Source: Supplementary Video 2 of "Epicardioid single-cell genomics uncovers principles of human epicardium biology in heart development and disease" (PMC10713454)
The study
The authors grow human pluripotent stem cells as 3D spheroids and push them towards heart cell types with a timed series of signalling factors (BMP4, activin A, bFGF, Wnt modulators, insulin). They compare spheroids that also received 0.5 µM retinoic acid from day 2 to day 5 with spheroids that did not ("noRA"). On day 8 the spheroids are embedded in a collagen I gel and then kept in maintenance medium.

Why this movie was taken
It is part of the basic comparison of the two conditions; Supplementary Video 1 is the with-retinoic-acid counterpart. It shows one whole spheroid at day 15 of differentiation without retinoic acid. Single panel, brightfield, no fluorescent marker: the thick spheroid looks dark because it blocks light. Which stem cell line was used is not stated for this movie. There are 116 frames; the frame interval is not stated and no clock is printed. Scale bar 500 µm.

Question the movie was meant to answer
Does the spheroid show any movement of its own at this stage, and if so, where, how strongly and how regularly?

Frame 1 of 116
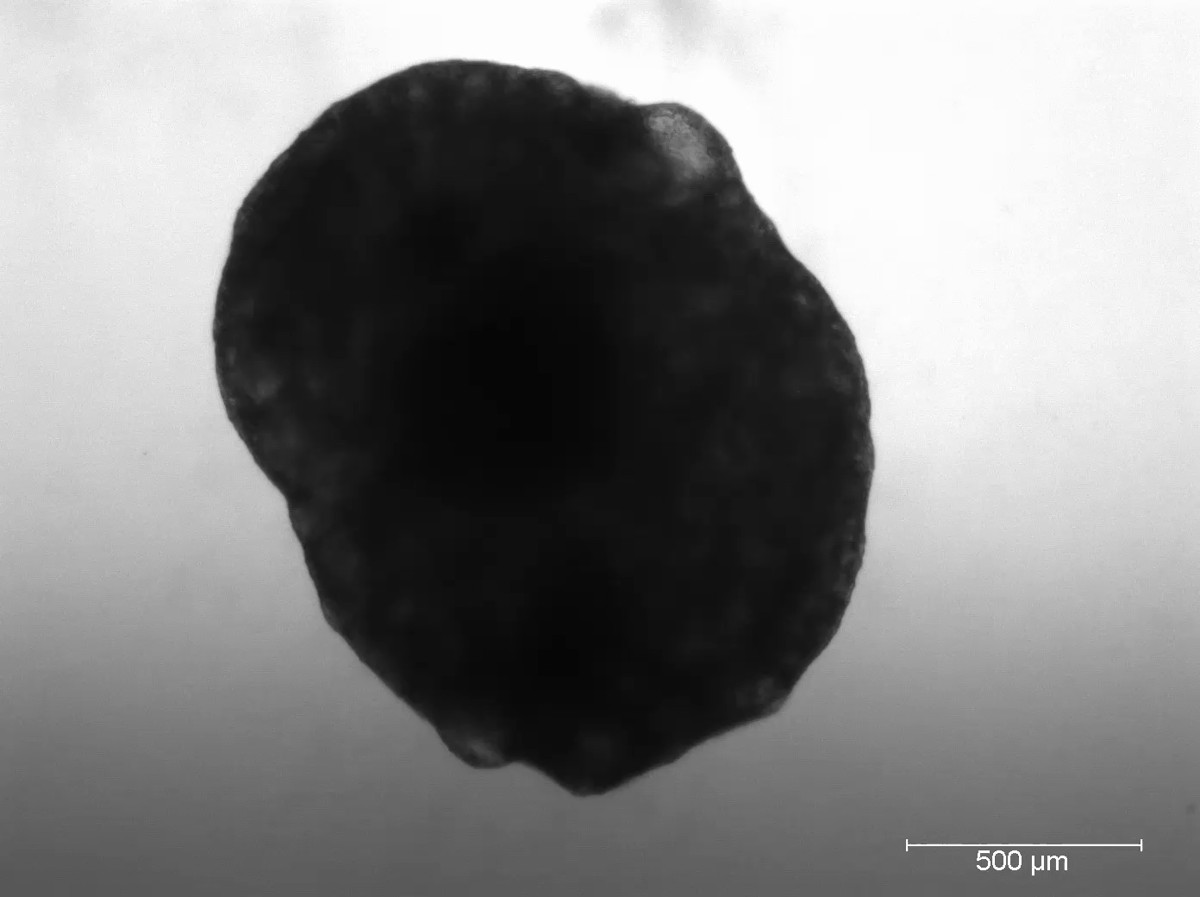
This is a ball of human heart-lineage tissue grown from pluripotent stem cells. BMP4, activin A, bFGF and Wnt modulation steered the cells through mesoderm toward cardiac fates, and collagen I has supported the tissue since day 8. By day 15, comparable cultures usually contain cardiomyocytes. In these cells, each action potential lets calcium in, releases more from internal stores and shortens the sarcomeres; gap junctions pass the excitation on, so coupled cells contract together, and spontaneously firing cells set the rhythm.

This spheroid never received retinoic acid, a signal that in embryos helps pattern inflow and atrial progenitors and supports epicardial development. The test is whether tissue made without it still drives its own movement, and whether that movement is local or shared, strong or weak, regular or not.

For now the spheroid is an intact, compact mass about 1.4 by 1.6 mm, thick enough to block light almost completely, so its inner cell layers cannot be read. Its surface is continuous but lobed, and a few translucent bulges at the rim are probably thinner tissue or small fluid-filled cavities. One frame cannot tell rest from contraction; this outline is the reference for any later shortening.

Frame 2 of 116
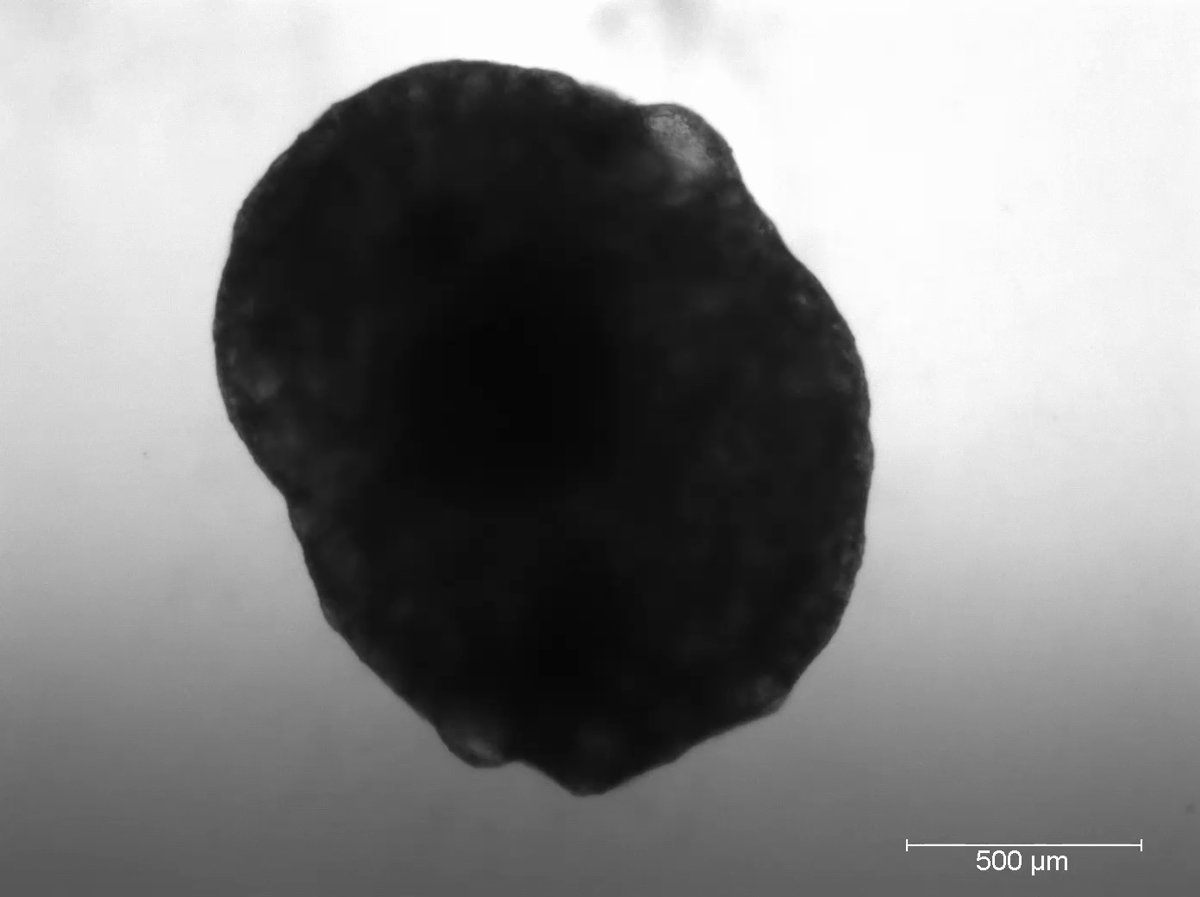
The spheroid makes a first, barely visible movement. The large translucent bulge and the rounded dome beside it settle inward by about 1 to 2.5 µm, and the corner on the bulge side of the opposite pole and the small blister next to that pole ease in by 1 to 2 µm. The pole itself has hardly moved. The change is uneven around the outline, so a shift of the whole spheroid does not fully explain it, but it is close to the limit of what these frames can resolve.

If real, it could be the very start of a contraction. In cardiomyocytes an action potential lets calcium in, store release follows, and the first crossbridges take up slack before the tissue shortens visibly; the end that moves first would then hold the earliest-activated or least-loaded muscle. Slow settling in the gel would look the same over one step. Activity in the opaque core cannot be seen. The outline of frame 1 remains the better resting reference.

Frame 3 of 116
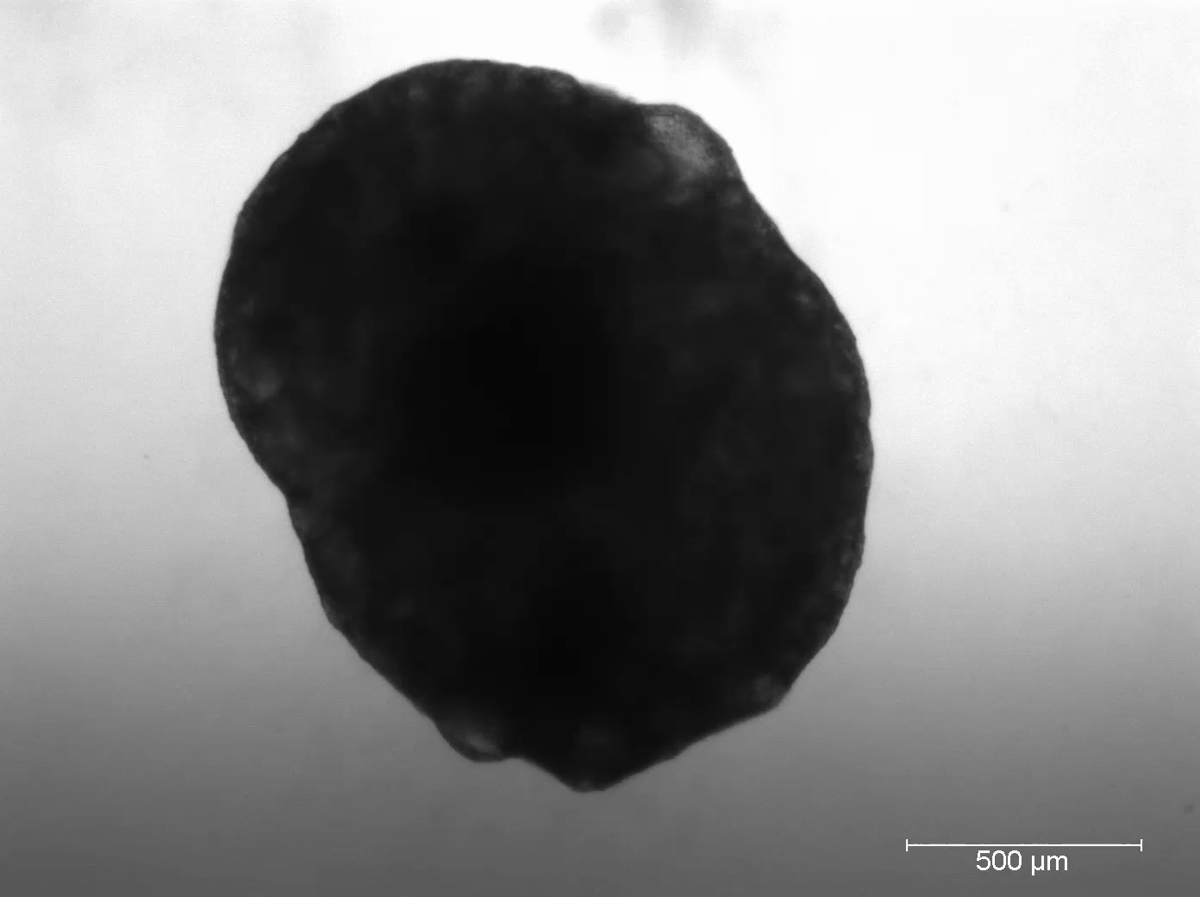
The spheroid now makes its first clear movement, small and uneven, which fits a contraction. The whole third of the tissue around the pole opposite the large bulge draws in: the pole by about 8 µm, the small blister beside it by about 11 µm and narrowing, and the neighbouring corner and the flank beyond the blister by about 7 µm. At the other end the bulge flattens by only about 2 µm, while the flank next to it is pushed outward by about 4 µm. The rest of the rim moves by less. Drift of the whole spheroid would not draw in some parts and push out others.

Probably an action potential has spread through coupled cardiomyocytes and their sarcomeres are shortening, mostly along the axis toward the pole. Tissue barely compresses, so shortening in one direction should bulge it in another, which would explain the outward flank. The thin blister and bulge may be deformed passively, so the site of greatest movement need not be where the beat began. Return to the earlier outline, then repetition, would distinguish a beat from a slow settling.

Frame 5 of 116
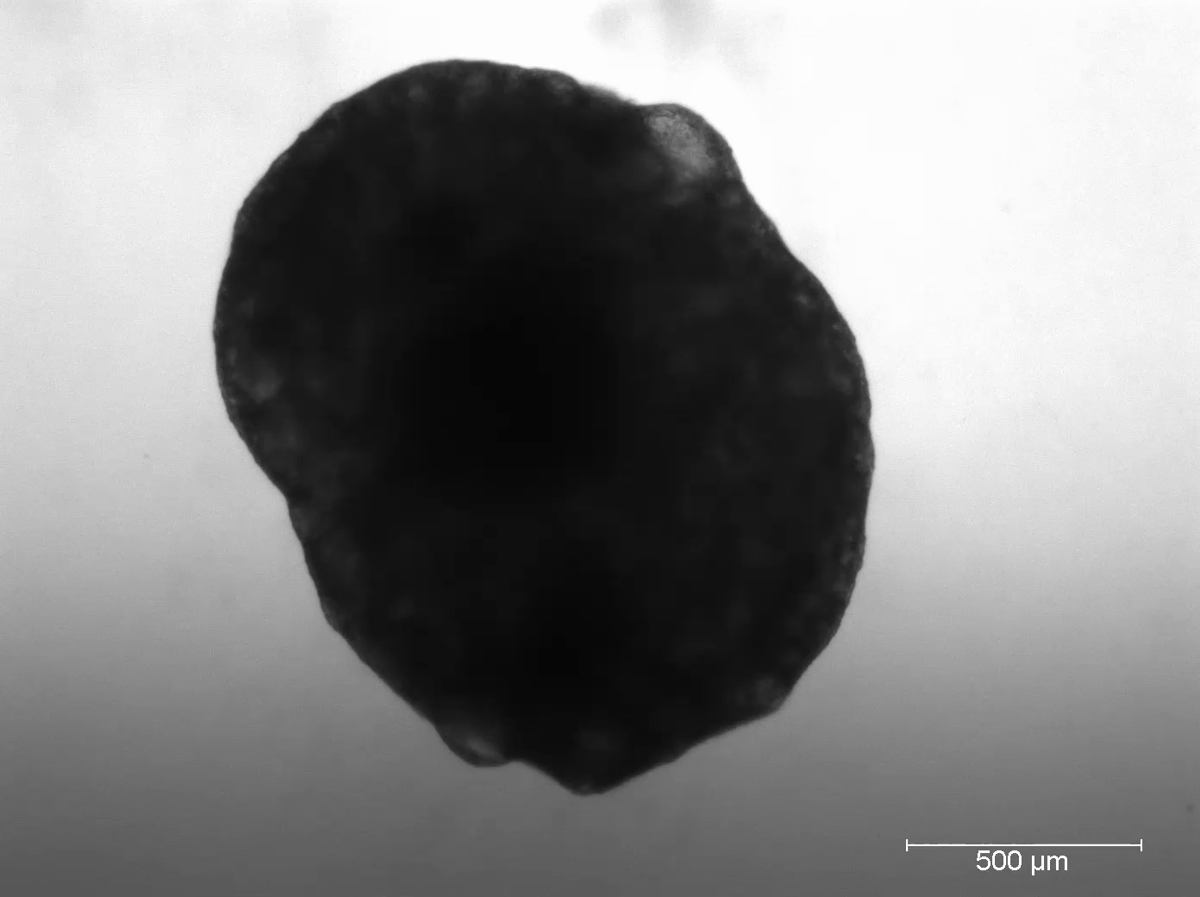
The spheroid now relaxes. The pole moves back out by about 6 µm, the small blister by about 9 µm, and the corner and the flank beyond the blister by about 7 µm. At the other end the large bulge regains its rounder shoulder, and the flank next to it, which had been pushed outward, sinks back by more than 3 µm. This reversal favours a beat over slow settling of the tissue, which would have kept going one way.

The cardiomyocytes are probably pumping calcium back into their stores and out of the cell, so crossbridges detach and the stretched tissue and gel recoil. The recovery is not simultaneous: by frame 4 the corner has lost about half of its inward pull, while the pole and blister still hold about four fifths of theirs and let go mainly in the second step. Relaxation may therefore finish last at the pole. About a fifth of the deformation remains at frame 5. The unstated frame interval leaves the duration unknown, and rhythm still needs a second beat.

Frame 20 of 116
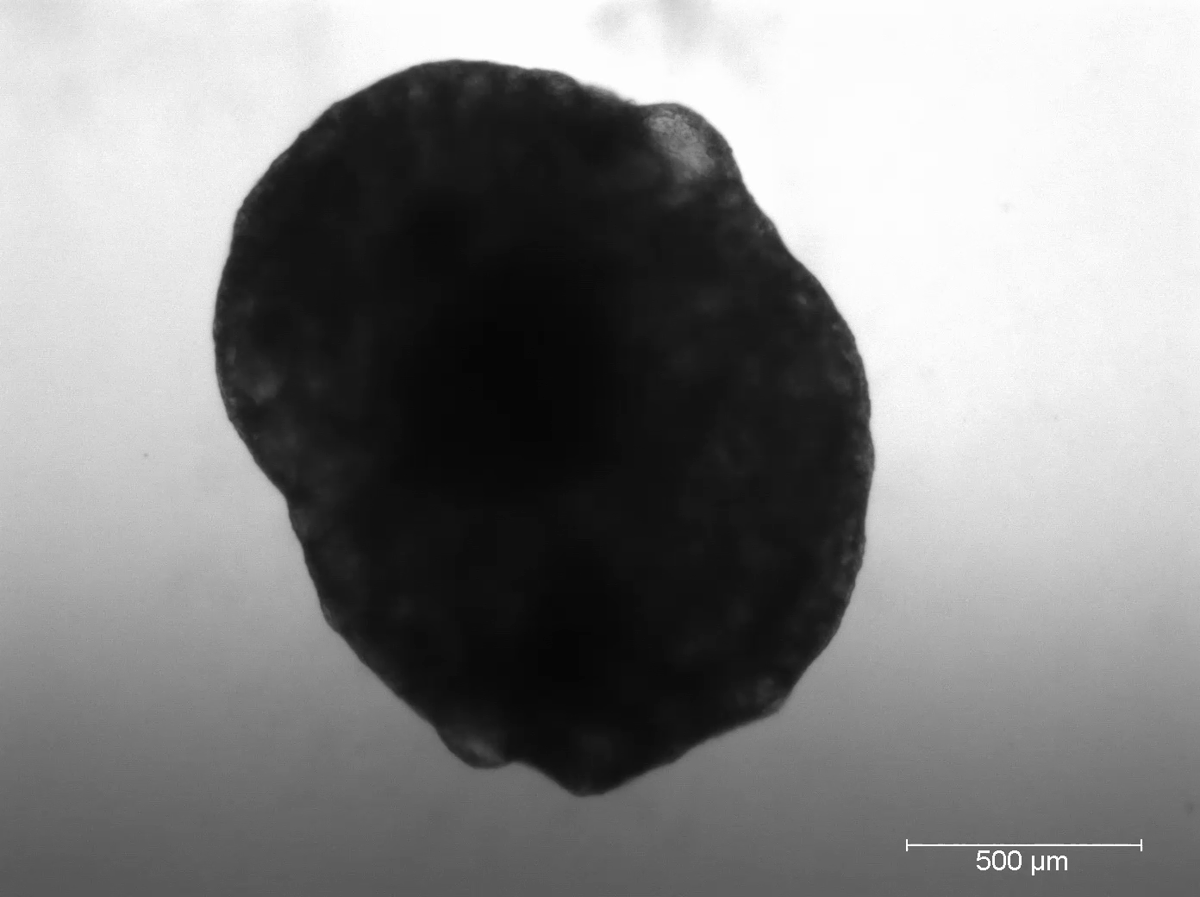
The spheroid stays at rest through this interval. The pole that pulled in at frame 3, the small blister beside it and the lobed flanks hold their relaxed positions. The large bulge keeps its rounded shoulder, with only slight changes in its pale interior, too small to count as a beat. The tissue has therefore come back to a stable resting length, which strengthens the reading of frame 3 as a brief contraction.

If it was a beat, the cardiomyocytes are probably in a long diastole, with calcium low, crossbridges detached and pacemaker-like cells drifting slowly back toward threshold. The visible movement took about three frames, and the quiet period has already lasted about five times that, so the tissue would spend most of its cycle relaxed. A very short twitch or activity in the opaque core could be missed. With no second contraction yet seen, neither rate nor regularity can be judged.

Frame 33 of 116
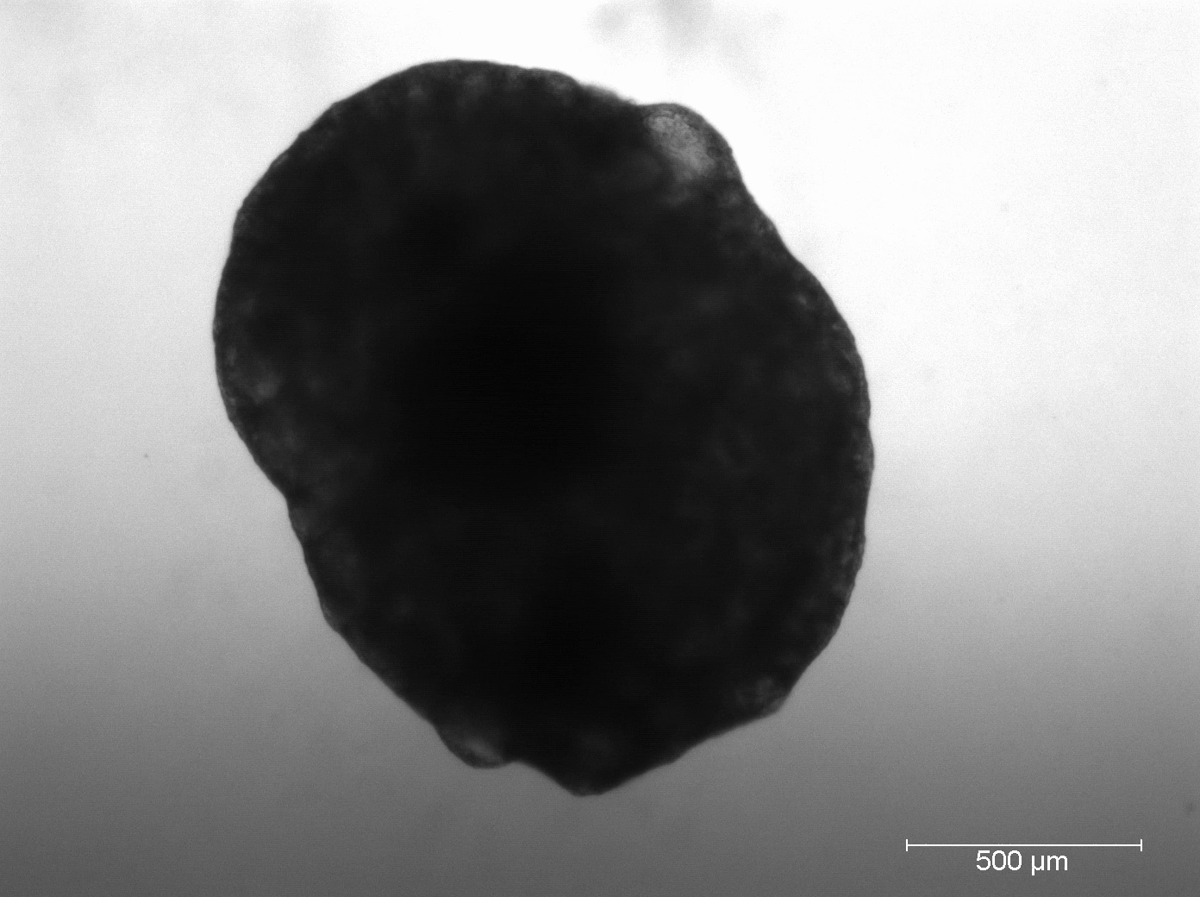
The spheroid stays at its relaxed length. The pole and small blister that moved at frame 3 hold their outline, as do the flanks and the large bulge, and the slight texture differences are no bigger than image noise.

The quiet spell now covers about 28 frames since the relaxation at frame 5, roughly nine times as long as the movement itself. Any beat this tissue makes is therefore infrequent relative to its duration, unless brief or deep contractions go unseen. Probably the cardiomyocytes are in a prolonged diastole, with low cytosolic calcium and slow spontaneous depolarisation in the cells that set the rhythm. Few or weakly automatic pacemaker-like cells would lengthen that wait, but brightfield cannot identify them, and the pause cannot yet be attributed to the missing retinoic acid. A single isolated contraction also remains possible; only a second one would establish a rhythm.

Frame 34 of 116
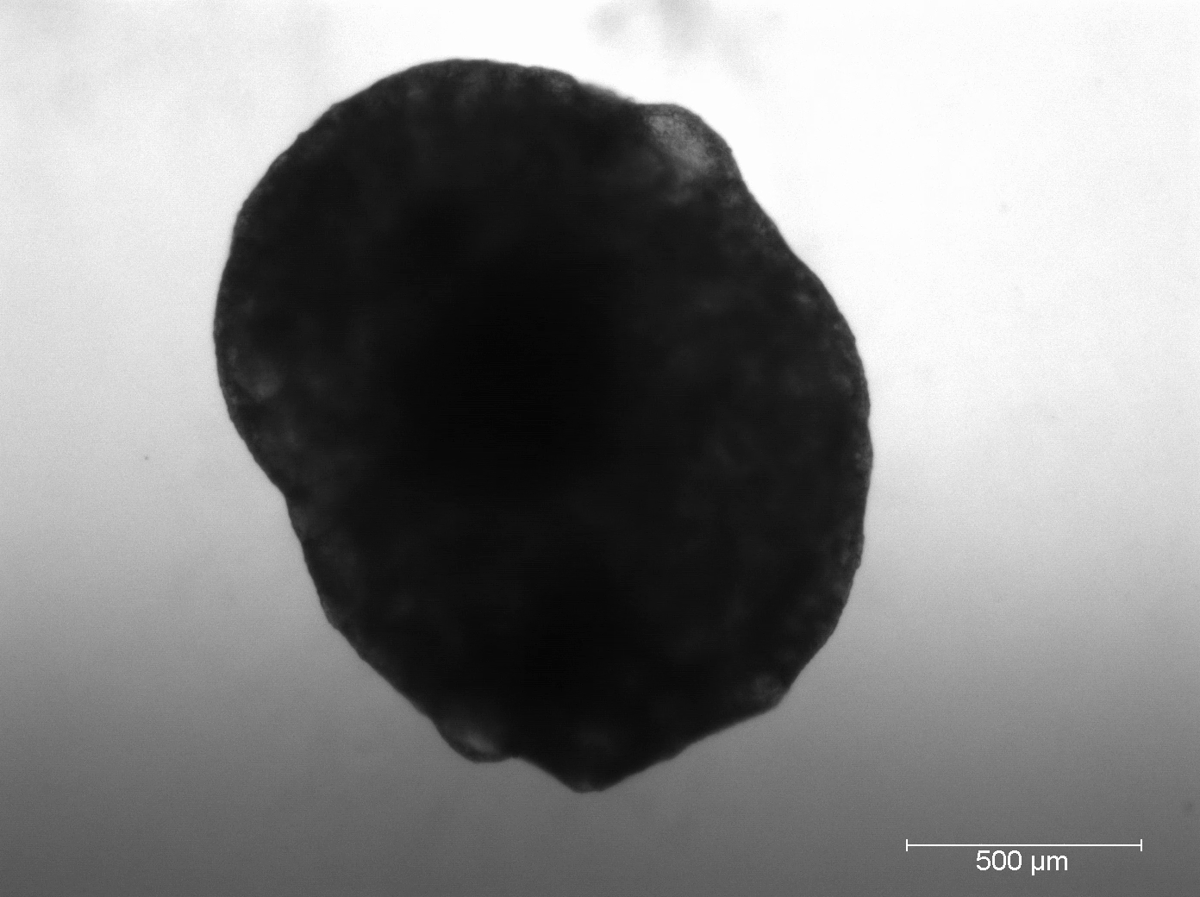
The spheroid contracts again, and the same parts of it move as at frame 3. Within one frame step the pole draws in by about 8 µm, the small blister beside it rises by about 11 µm and its pale interior narrows, and the neighbouring corner and the flank beyond the blister come in by 7 to 8 µm. At the opposite end the large bulge loses some of its rounded shoulder, dipping by about 2 µm, while the flank next to it is again pushed outward by nearly 4 µm.

This makes spontaneous beating much more likely than a single isolated twitch. Coupled cardiomyocytes have probably been triggered again, with calcium release shortening their sarcomeres within this interval. The pattern around the outline is almost the same as in the first beat, which suggests the same muscle is recruited along a similar route, though soft rim tissue may simply show a pull from deeper inside. The two clear contractions are about 31 frames apart, with no beat in the frames between. A third is needed to judge regularity.

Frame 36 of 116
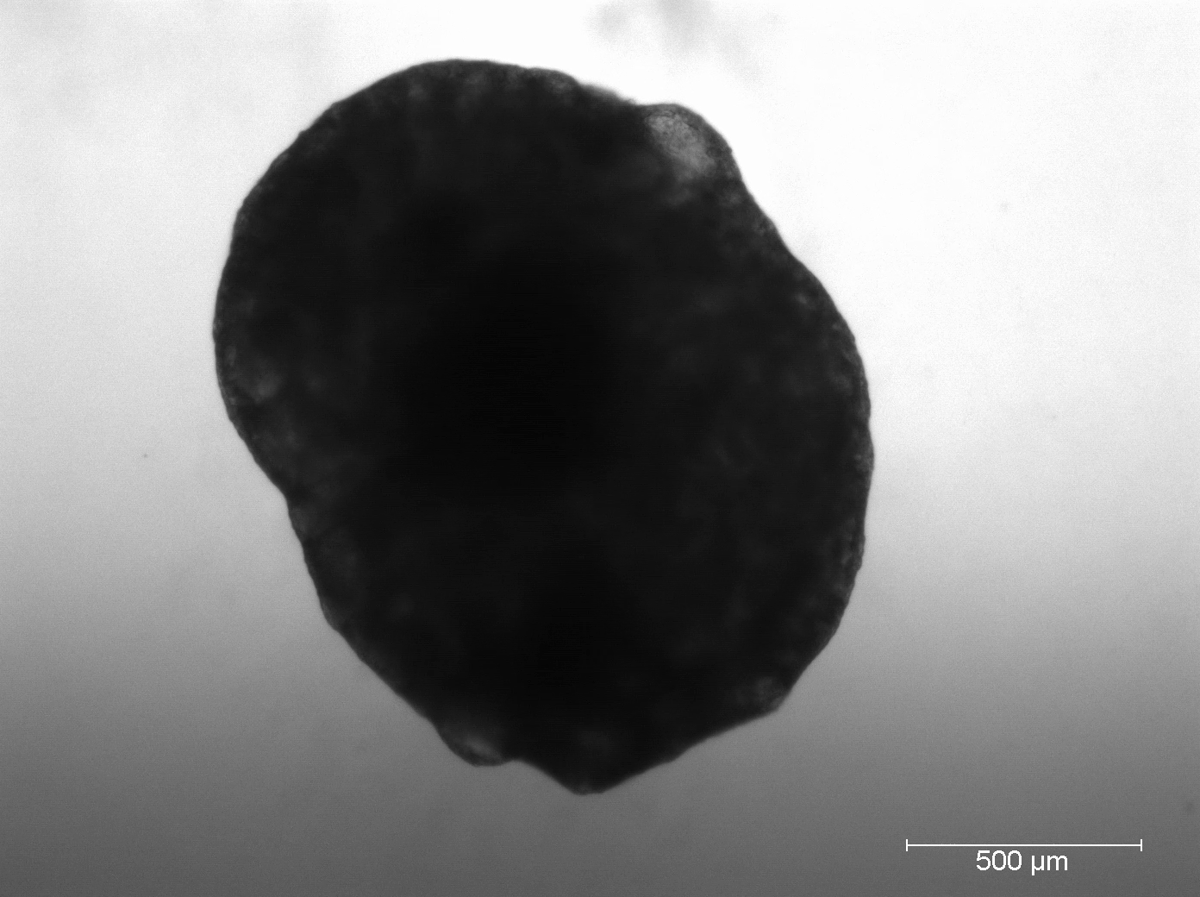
The spheroid relaxes again, completing a second contraction and relaxation cycle. The pole, blister and corner stay drawn in through the first frame step, while the large bulge sinks about 1 µm further. In the second step the pole and corner move back out by about 5 µm and the blister by about 8 µm. The bulge regains its rounded shoulder, and the flank next to it, which had been pushed outward, falls back by more than 2 µm. About a quarter of the deformation is still present at frame 36.

This closely repeats the first beat: a pull within about one frame step, then recovery over two, mostly in the second. The brief hold probably reflects cytosolic calcium staying high enough to keep crossbridges attached. As calcium is cleared, they detach, and the deformed tissue and surrounding gel recoil.

Two matching cycles make passive settling or a chance disturbance unlikely, so this tissue probably contains working, coupled cardiomyocytes even without added retinoic acid. The movement is weak: the silhouette shrinks by only about 0.7% at each contraction. Regularity still rests on one measured interval.

